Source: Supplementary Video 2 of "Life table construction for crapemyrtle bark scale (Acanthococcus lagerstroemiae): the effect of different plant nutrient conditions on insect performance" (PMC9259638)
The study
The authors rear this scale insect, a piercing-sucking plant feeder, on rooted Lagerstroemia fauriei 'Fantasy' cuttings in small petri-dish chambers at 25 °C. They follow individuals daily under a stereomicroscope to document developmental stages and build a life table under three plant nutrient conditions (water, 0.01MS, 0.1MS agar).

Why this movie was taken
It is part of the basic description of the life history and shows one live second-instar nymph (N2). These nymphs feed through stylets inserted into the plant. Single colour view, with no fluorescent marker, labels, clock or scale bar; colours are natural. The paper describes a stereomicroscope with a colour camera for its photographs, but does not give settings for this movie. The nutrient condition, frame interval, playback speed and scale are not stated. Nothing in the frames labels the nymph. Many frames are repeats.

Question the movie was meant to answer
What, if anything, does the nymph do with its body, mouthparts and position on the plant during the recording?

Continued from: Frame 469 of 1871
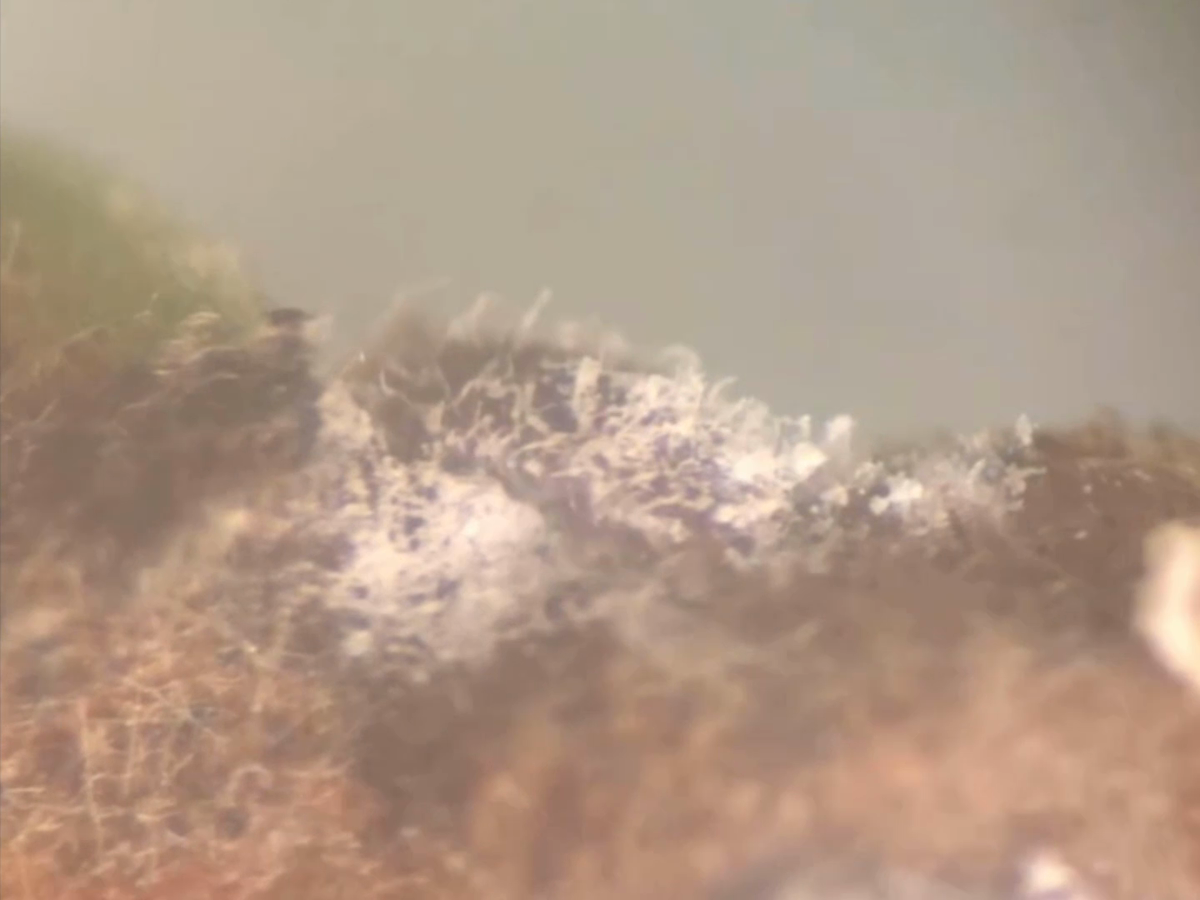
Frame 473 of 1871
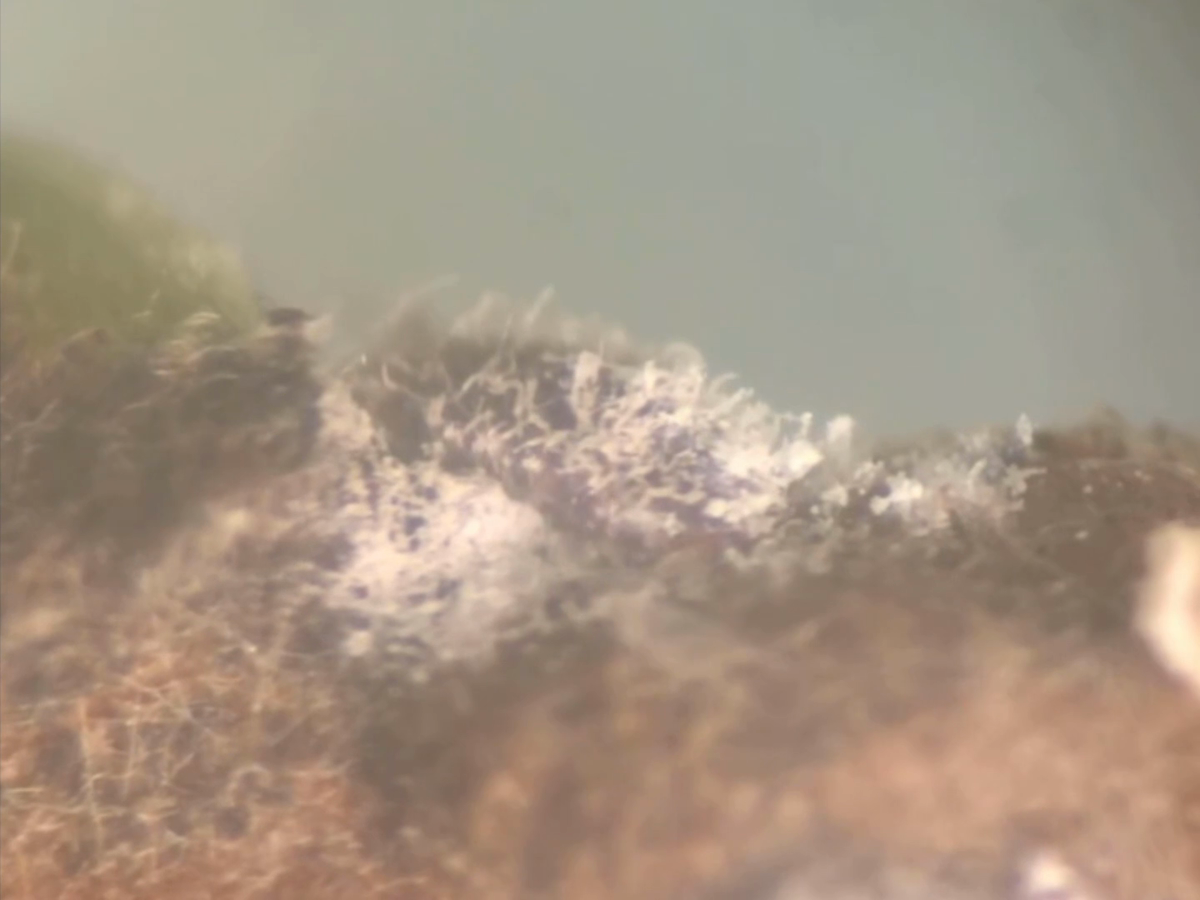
The nymph lifts again, continuing its run of small strokes. The wax on its near flank, crest and far slope rises by about one to two hundredths of the visible body length, and the far slope also slides a little toward the nub, more than the upright tuft does. The lower waxy patch and the wax beyond the far slope stay in place. Refocusing alone would not move the whole coat past immediate neighbours that hold still, or move one part of it more than another.

Body-wall muscles are probably tilting and slightly shortening the trunk over a held base, with wax carried passively on the cuticle. There is no step along the bark, so stylets or legs could still be anchoring the insect, although neither is visible. The lower patch staying behind supports its being separate from this body. The reddish area under the near edge shows no clear shift of its own, so it could be bark or an unmoved underside. The cooler tone is camera colour balance again, not pigment change.

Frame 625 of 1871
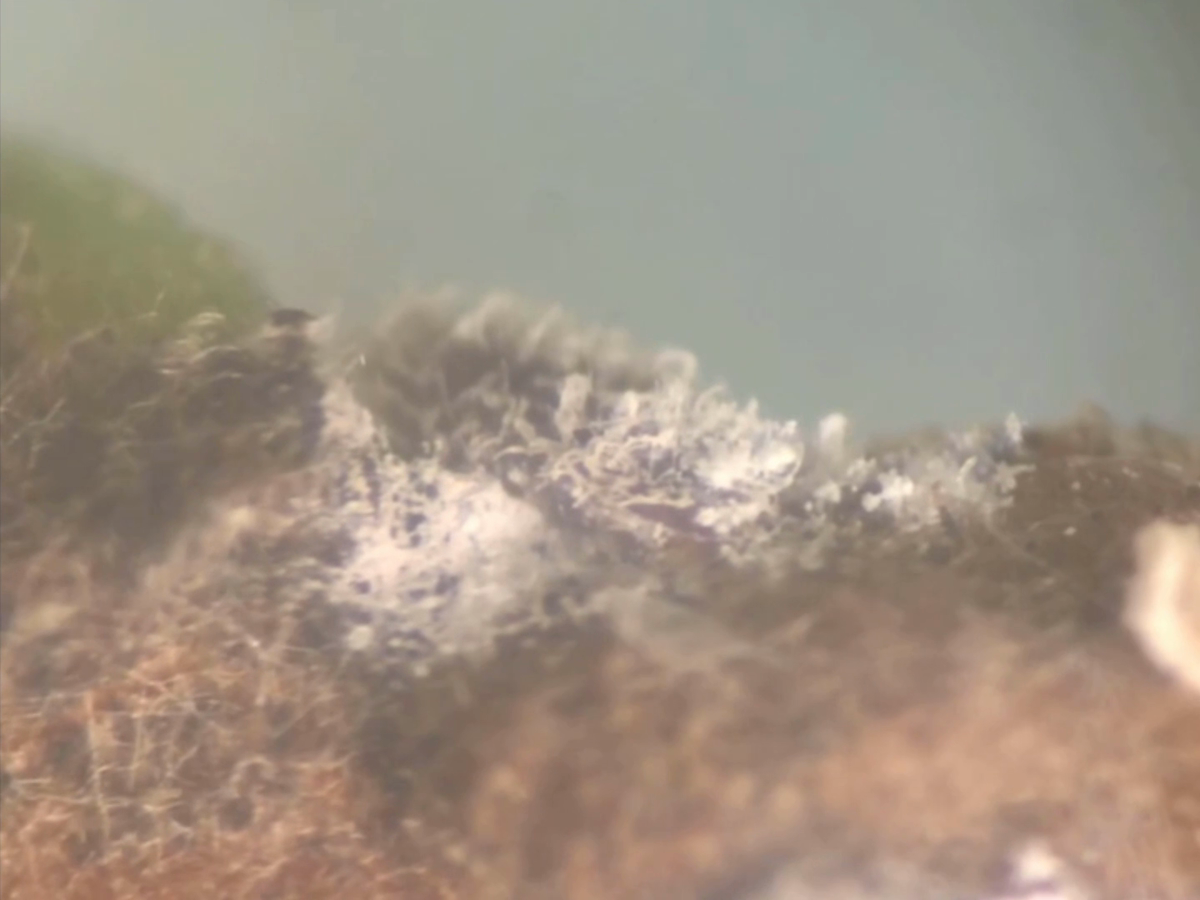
The nymph rocks more strongly without leaving its place, then falls still. First its far slope lifts, by about a twentieth of the visible body length, while the end beside the nub hardly rises; then the whole back drops and rises in a series of smaller strokes. Late in the interval the upright tuft drops toward the insect's lower edge and the body slips toward the nub in one quick step. After that it holds its pose through the last frames. The lower waxy patch and bark nub stay put. More of the softly focused back shows behind the tuft after the drop, so the body has probably rolled its near flank downward.

The far slope ends drawn in, with a wider gap from the wax beyond it, so neither end is fixed. Body-wall muscles could be rolling and shortening the body over a gripped or stylet-anchored underside. A reddish slit is clearer below the near-flank curls; it may be a cuticle fold, underside or limb. No stylet or droplet appears, so probing, posture adjustment and excretion remain unresolved.

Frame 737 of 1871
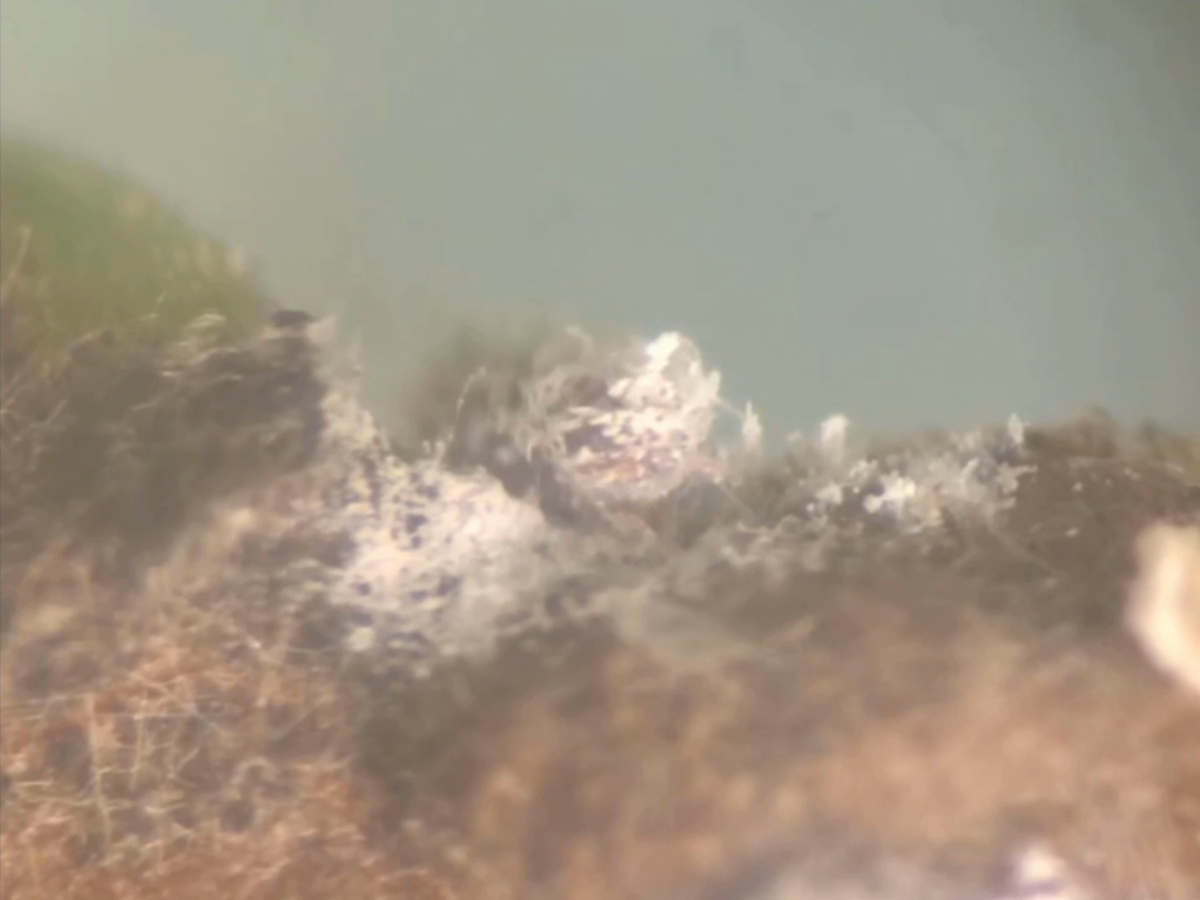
The nymph breaks a still spell with its largest movement so far, swinging into a pivot that lifts its far slope off the bark. It holds its pose for almost the first half of the interval, then rears vigorously. Its end beside the nub peels away from the lower waxy patch, leaving a fine curved thread standing there, and its near flank tips up as a slender orange-brown projection emerges under the lower edge and reaches toward the bark. The long mound becomes a compact, nearly end-on body, baring wax-dusted bark where the far slope lay. Fine strands now run from the body to a tuft left beyond it, probably wax that had stuck to the bark.

The orange-brown projection changes angle and moves with the body, so it is insect rather than bark, and its slenderness suits a leg; no joint is resolved yet. Legs probably push and grip while body-wall muscles bend the trunk. So large a turn could begin relocation with stylets withdrawn or being withdrawn, or be a swivel about flexible, still-inserted stylets. The lower patch stays put, supporting its being separate from this body.

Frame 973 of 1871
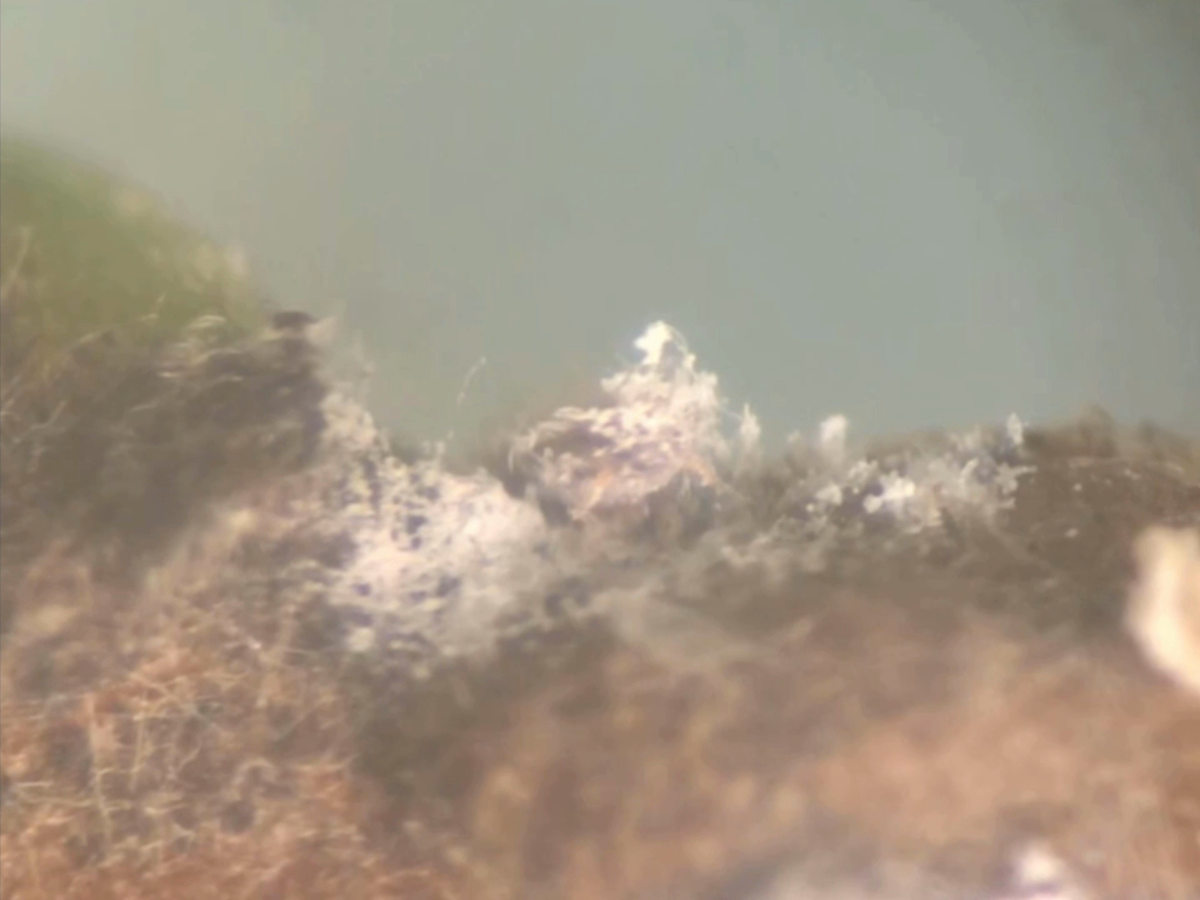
The nymph keeps its turned, compact pose and rocks on the spot, so the big pivot has not become a walk. Its crest tuft rises steeply, drops as the softly focused back rolls into view, then rises again, dips and ends raised, while the lower waxy patch and far tuft stay put. By the end the back sits lower behind the lifted tuft, and the bark bared by the turn stays uncovered.

Several slender, orange-brown pieces now show. One reaches outward on the side of the far tuft, another slants beneath the near edge, and when the body is raised, thin struts span the dark gap between its underside and the bark, converging downward in a V. These are probably legs bracing the raised trunk; antennae could account for the outward piece. Separate leg segments are not clearly resolved.

The body therefore seems to be propped off the bark while trunk muscles tilt it. Repeated tilting without displacement suits movement about a held point, perhaps inserted stylets or gripping claws. Working stuck stylets free would look the same, and the mouthparts remain hidden.

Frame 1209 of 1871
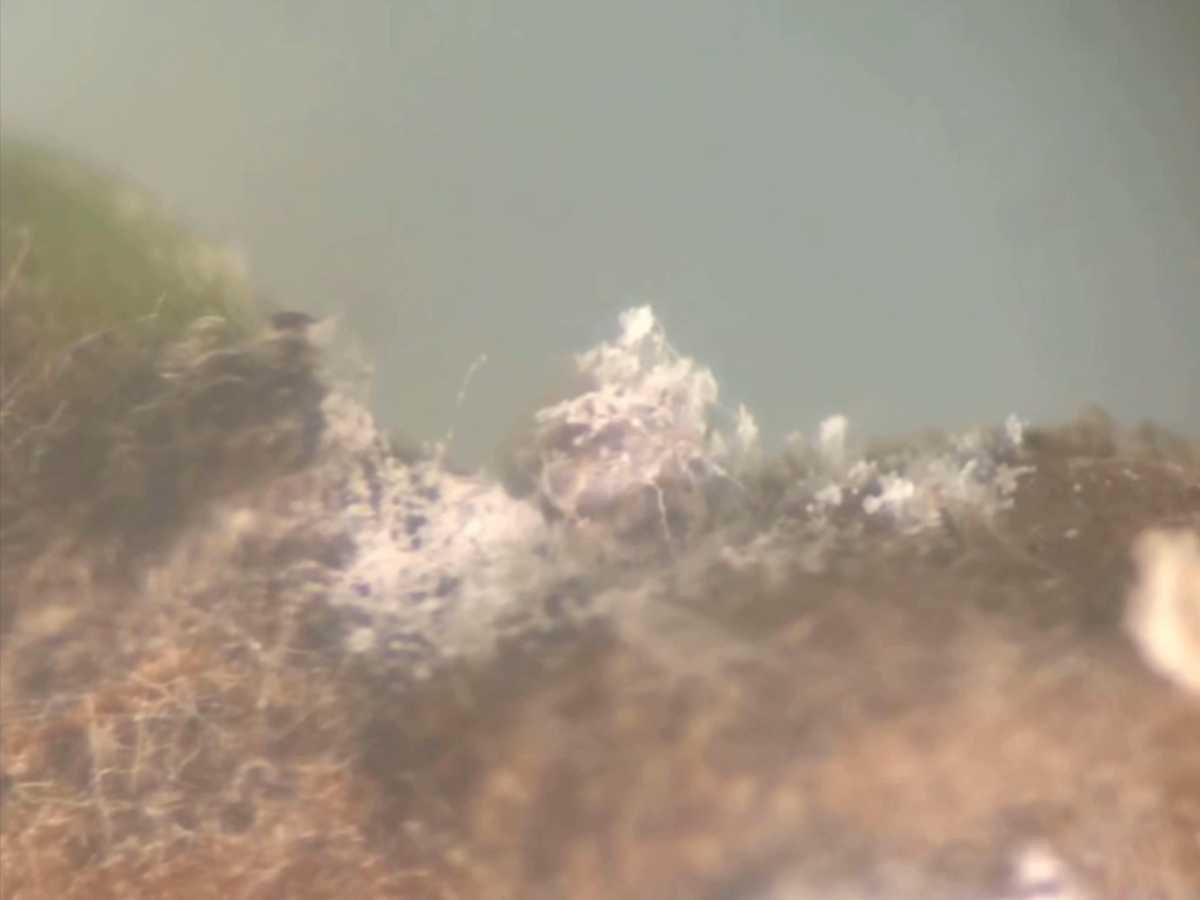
The nymph keeps rocking on the same spot, now visibly propped on a bent leg. Its crest rises, sinks, rises, dips and rises again, ending more upright. Under the edge nearer the far tuft, an orange-brown limb runs from the body, bends sharply and descends to the bark. Its lower end keeps nearly the same place through a series of frames, then swings outward and later inward before returning. That bend and repositioning make it a leg rather than an antenna or wax. The lower patch and far tuft stay put.

By the end, a fine, pale strand runs from the near edge to the bark, beside the leg, with fainter strands toward the far tuft. The fainter ones are probably wax threads pulled taut by the lift. The near one could be a wax thread or the exposed stylet bundle: it appears as the body rises and runs nearly straight, but no labium is resolved at its base, and its paleness leans toward wax.

Leg extension plus trunk bending would explain the cycle. Repeated lifting over a held base fits bracing, or tugging at anchored mouthparts, better than walking.

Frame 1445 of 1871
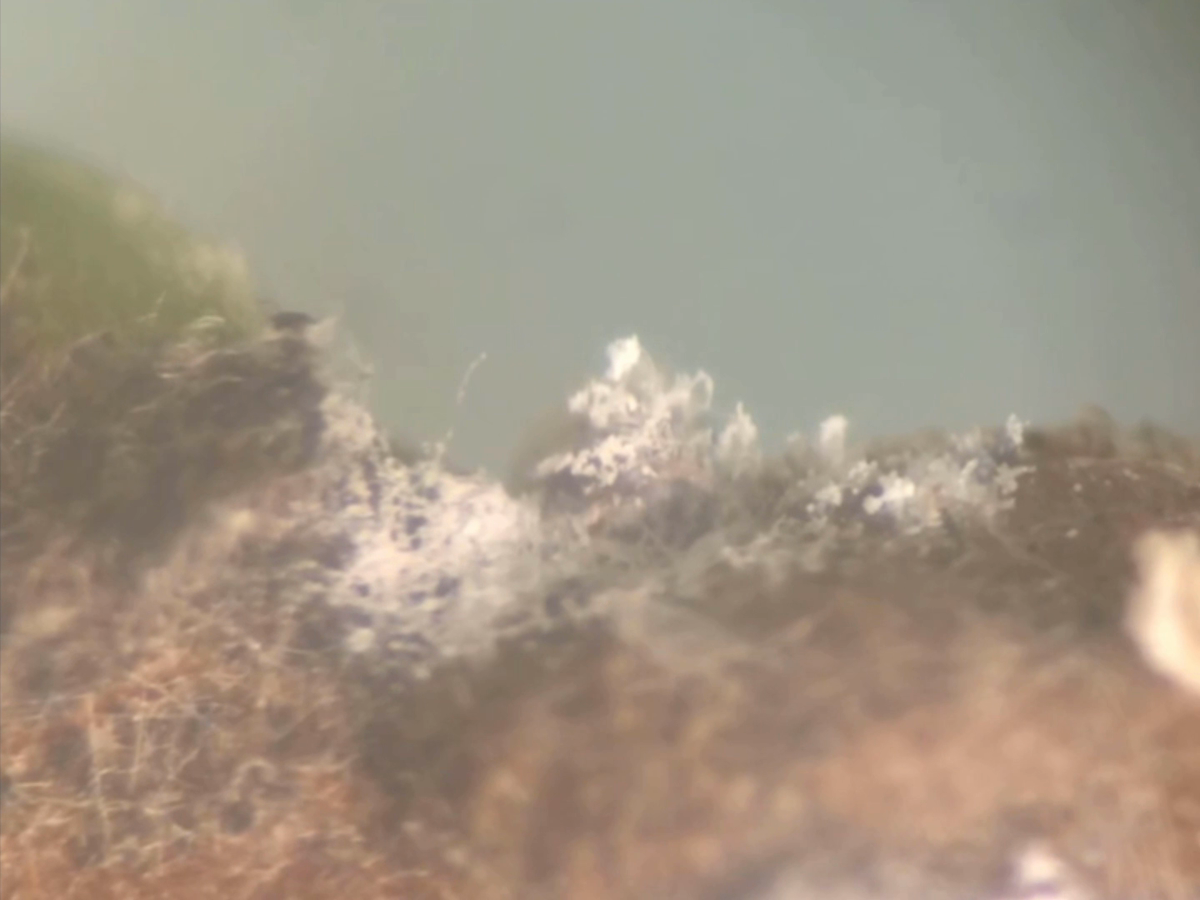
The nymph goes through several large lift-and-lower cycles and ends crouched, still on the same spot. It sinks, rears until the near edge clears the bark and a broad, pinkish-purple, thinly waxed surface, probably the underside or lower flank, faces the viewer, and holds much of that height for a long spell. It then drops sharply, rears again just as high, and falls into a crouch lower than at the start. Curved orange-brown limbs show beneath the raised edge, so legs probably extend and fold while trunk muscles tilt the body. The lower patch stays put throughout.

The pale strand first gains a small bead along its length, then fades as the body makes its first drop, and does not return in the same place when the body rears again. A wax thread that slackened or snapped would do this, but so would a stylet bundle drawn out of the bark, and focus or viewing angle could hide either. Other pale threads on the far-tuft side stretch during the last rear and look like wax.

The repeated rearing could be repositioning or the work of freeing the mouthparts or claws; neither feeding nor withdrawal is shown directly.

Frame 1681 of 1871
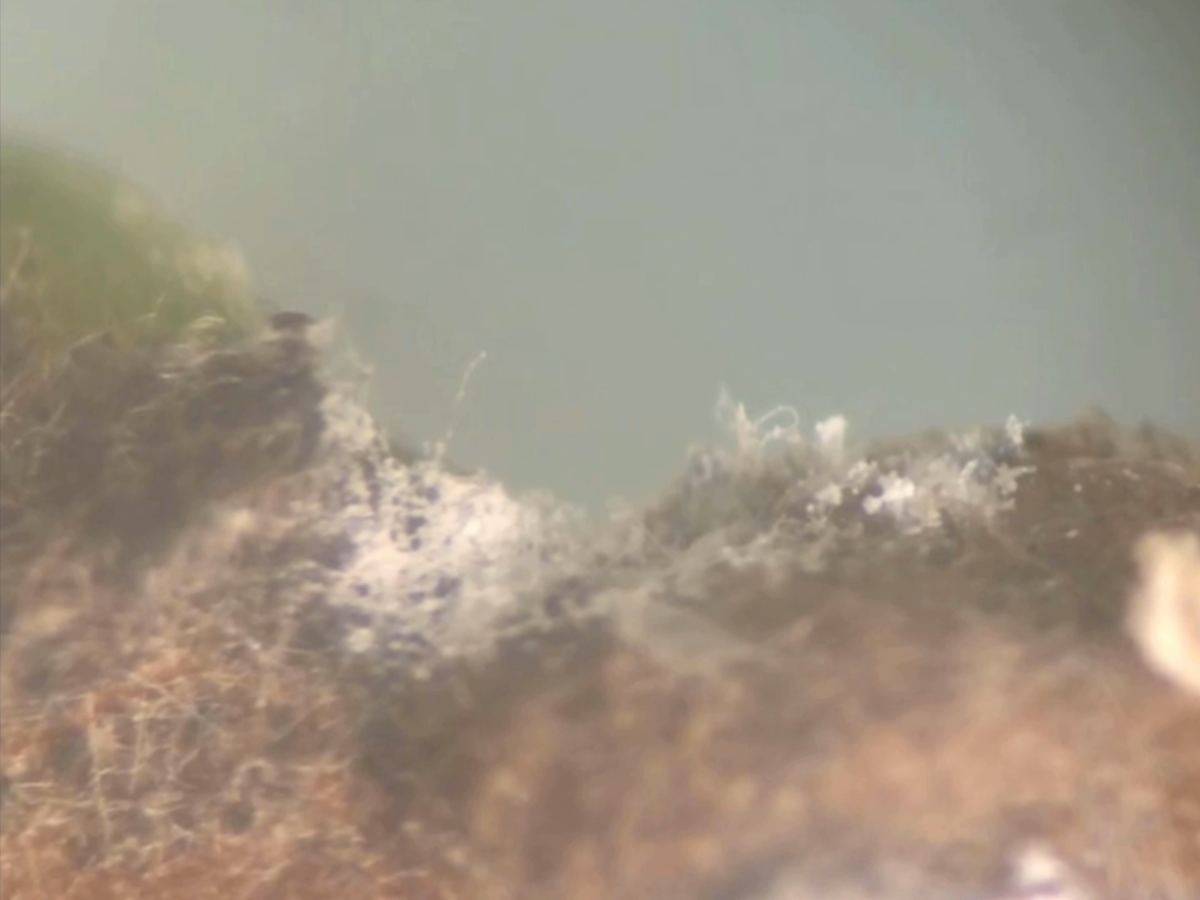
The nymph abandons its site and almost certainly walks away along the bark. It first rears once more, then slips behind the ridge and softens to a faint shape, while neighbouring wax stays sharp, so the body itself moved in depth. Before it is lost, it comes forward again on the side of the far tuft: its bright crest tuft leads, the long purplish-brown body follows behind, and it passes the far tuft close above the bark and is out of view well before the current frame. The crest tuft links the departing body to the rocking one, so it is the same insect. The exit takes only a few dozen frames after more than a thousand of rocking on the spot. Legs most likely carry it, though their steps are too blurred to follow; being lifted away is less likely but not excluded.

Any inserted stylets must now be out of the plant. The rocking may have been the work of loosening mouthparts, claws or wax before leaving, though withdrawal was not seen directly. As the body moves off, wax threads spring into loops on the ridge and then stay motionless, probably pulled from its coat. The lower patch also remains, clearly a separate object.

